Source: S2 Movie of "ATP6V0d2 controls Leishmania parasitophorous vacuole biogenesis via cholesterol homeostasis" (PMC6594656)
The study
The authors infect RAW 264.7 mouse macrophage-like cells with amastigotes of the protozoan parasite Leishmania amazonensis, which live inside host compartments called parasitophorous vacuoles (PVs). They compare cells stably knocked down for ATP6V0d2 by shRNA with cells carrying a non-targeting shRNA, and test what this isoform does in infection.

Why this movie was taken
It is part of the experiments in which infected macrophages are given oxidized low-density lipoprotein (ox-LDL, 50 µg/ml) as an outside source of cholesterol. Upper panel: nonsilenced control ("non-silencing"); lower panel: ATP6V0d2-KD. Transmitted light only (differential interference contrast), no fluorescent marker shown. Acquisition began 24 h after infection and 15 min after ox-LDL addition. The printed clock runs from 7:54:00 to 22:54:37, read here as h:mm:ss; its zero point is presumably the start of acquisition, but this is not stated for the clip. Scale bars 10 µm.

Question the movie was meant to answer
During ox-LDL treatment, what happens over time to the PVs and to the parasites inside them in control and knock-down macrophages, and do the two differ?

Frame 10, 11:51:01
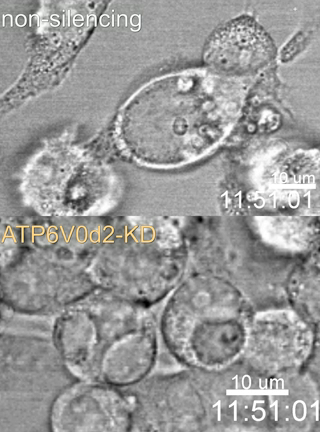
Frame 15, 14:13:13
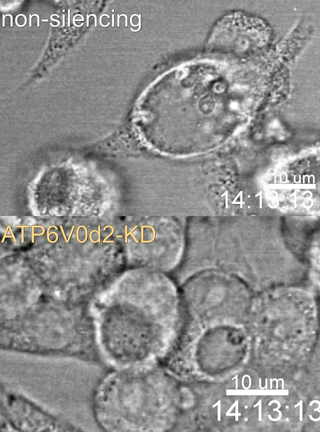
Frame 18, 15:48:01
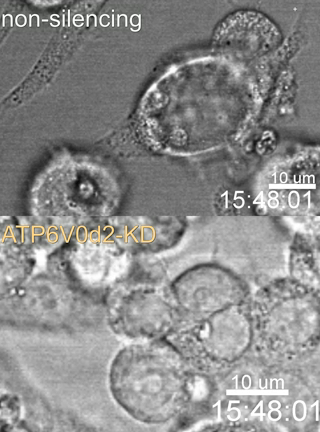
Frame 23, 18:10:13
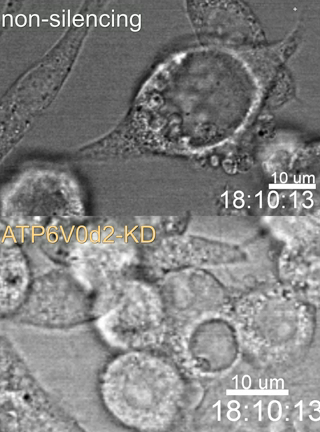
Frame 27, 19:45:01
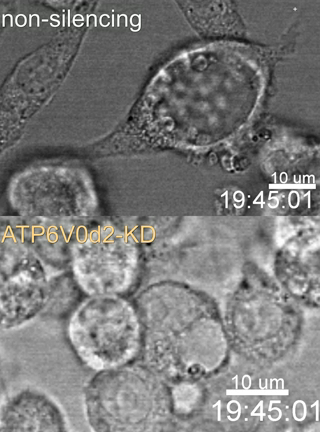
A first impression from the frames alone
The body in the knock-down vacuole travels round the wall in one direction, about 300 degrees in 11 hours. Seen: taken in order, the body's positions are not random. It sits on one flank at 11:03–12:38, a little further round at 13:25–15:00, on the opposite flank at 15:48, past that at 17:22–18:10, at the base at 18:57–19:45, and near its starting flank at 22:07. Read as the shortest step each time, this is nearly monotonic and counter-clockwise as displayed, with only small reversals. The paler rounded region that is probably the nucleus stays on about the same side of the vacuole, so turning of the whole cell does not easily explain it. Inference: the PV may rotate inside the cytoplasm (dynein/kinesin or cortical flow acting on the vacuole), or an attached amastigote may slide along the membrane. Earlier notes treated each position as an isolated focus or turning event. Caveats: sampling is every 47 min, the body is hard to find at 16:35, 20:32 and 21:19, and one step (15:00 to 15:48) is over 90 degrees, so its direction is ambiguous and two bodies could be involved.

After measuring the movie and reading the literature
Body shifts around vacuole wall; one-way circuit unproven
In one knock-down macrophage a granular body, which the authors read as dying parasite material, is seen at different places round the vacuole wall while the nucleus stays nearly still, but almost half of the apparent circuit is one unobserved jump and the remaining one-way order does not survive a second measurement.

One-way travel cannot be established here. It would need short-interval z-stacks, a way to identify the body, a second mark on the wall and more ox-LDL knock-down vacuoles. There is one vacuole in one movie, one plane every 47 min, and the direction test came out weak.

Leishmania amazonensis amastigotes commonly attach to the inner wall of their vacuole (PMC3279510). The granular body in this vacuole is real and its position changes. From 11:03 to 15:00 it stays on the right flank with no net direction. At 15:48 a bright refractile body lies on the opposite side; at 16:35 none is visible. From 17:22 to 22:07 a ring-like granular body is seen at lower left, base, then lower right. The net shift from 15:48 is about 146 degrees, or 122-169 with reading error. The nucleolus moves only about 4 degrees in that time, so the reader was right that turning of the cell in the plane is not the explanation.

The one-way circuit is another matter. Forty-five per cent of it is the single 141 degree step at 15:00-15:48; taken the other way the net is -49. The late hand track has 0 of 6 backward steps (p = 0.03), but 1 of 7 with the doubtful 21:19 patch (p = 0.11), 2 of 7 relative to the nucleolus (p = 0.19) and 2 of 5 by automatic peak (p = 0.31). The earlier frames, which the reader left out, add two near-reversals and show more than one cluster. Focus flips repeatedly.

Elsewhere the evidence is mixed. In the nonsilenced S2 cell, parasites lie at lower right early and left later, a net +304 degrees by shortest steps, but with a 136 degree step and 8 of 17 backward. Fig 4F shows that cell's parasites on the left, low, then lower right. In S1, 0 of 2 nonsilenced PVs under a different treatment turned (-9 and -37 degrees in about 20 h).

The best account is wall-associated amastigotes or their remains, moved slowly and irregularly as vacuole and cytoplasm remodel, sampled sparsely through changing focus. That they are parasite remains follows the authors, who describe killing and say nothing of position in the passages read; the figures showing this experiment plot no angle. Bead phagosomes do rotate in macrophages (PMC9512794). What might be new is only a net shift relative to the nucleolus in one vacuole; rotation, sliding and body switching remain untested.

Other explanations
1. One attached body, or the PV itself, turning one way about 300 degrees (reader): about 10%. For: net positive shortest steps; nucleolus nearly still; the S2 control PV nets +304 by shortest steps, and Fig 4F shows its parasites left at 0:00, low at 2:22, lower right at 8:41. Against: one unobserved step supplies 141 degrees here and 136 in the control; 8 of 17 control steps are backward; late order fails on re-measurement; frames 1-7 break the sequence; 0 of 2 S1 PVs turn. No second mark separates vacuole rotation from parasite sliding.

2. Focus alternation between fixed bodies explains everything: about 12%. For: polarity flips, missing body. Against: gradual f21-f31 shift across several focus states.

3. Whole-cell turning in the plane: under 3% for f8-31 (nucleolus +29 of 311 degrees). It probably contributes in f1-7, by eye.

4. Free debris tumbling in the lumen: about 5%. For: f1 and f10 off the wall in projection. Against: near one place for 4 h.

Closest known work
Nearest: PMC3279510 (opened, keyword passages): L. amazonensis amastigotes often bound by their posterior poles to the inner PV face; live PV remodelling. Same setting; circling not mentioned in the passages read. What would be left as new is a net shift of wall-associated material relative to the nucleolus in one PV.
PMC6594656 (source, opened): same cells; aberrant parasites reported, position not analysed.
PMC2998430 (opened, passages): L. major promastigotes swim inside L. amazonensis PVs; other stage and species.
PMC9512794 (opened, passages): 1 micrometre bead phagosomes translate and rotate in macrophages, linked to microtubule transport; makes vacuole rotation plausible, but far smaller cargo.
PMC7386624 (opened, passages): microtubule/dynein-dependent L. infantum phagosome maturation; not rotation.
PMC5719076 (abstract only): large phagosomes carried to the nucleus; translation.

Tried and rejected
Hand sequence f18-31 as proof of direction (p = 0.03): rejected after adding f30, nucleolus reference and automatic angles (p = 0.11-0.31).
Sign-flip over f8-31 (p = 0.016): driven by one step and the chosen start; p = 0.23 over all frames.
Automatic body detection: failed at f28; no body measured by hand at f20, f33.
Control PV net +304 as a repeat: different parasites visible at different times, one 136 degree step, 8 of 17 steps backward.
Literature searches: no direct match for PV rotation or one-way circling.

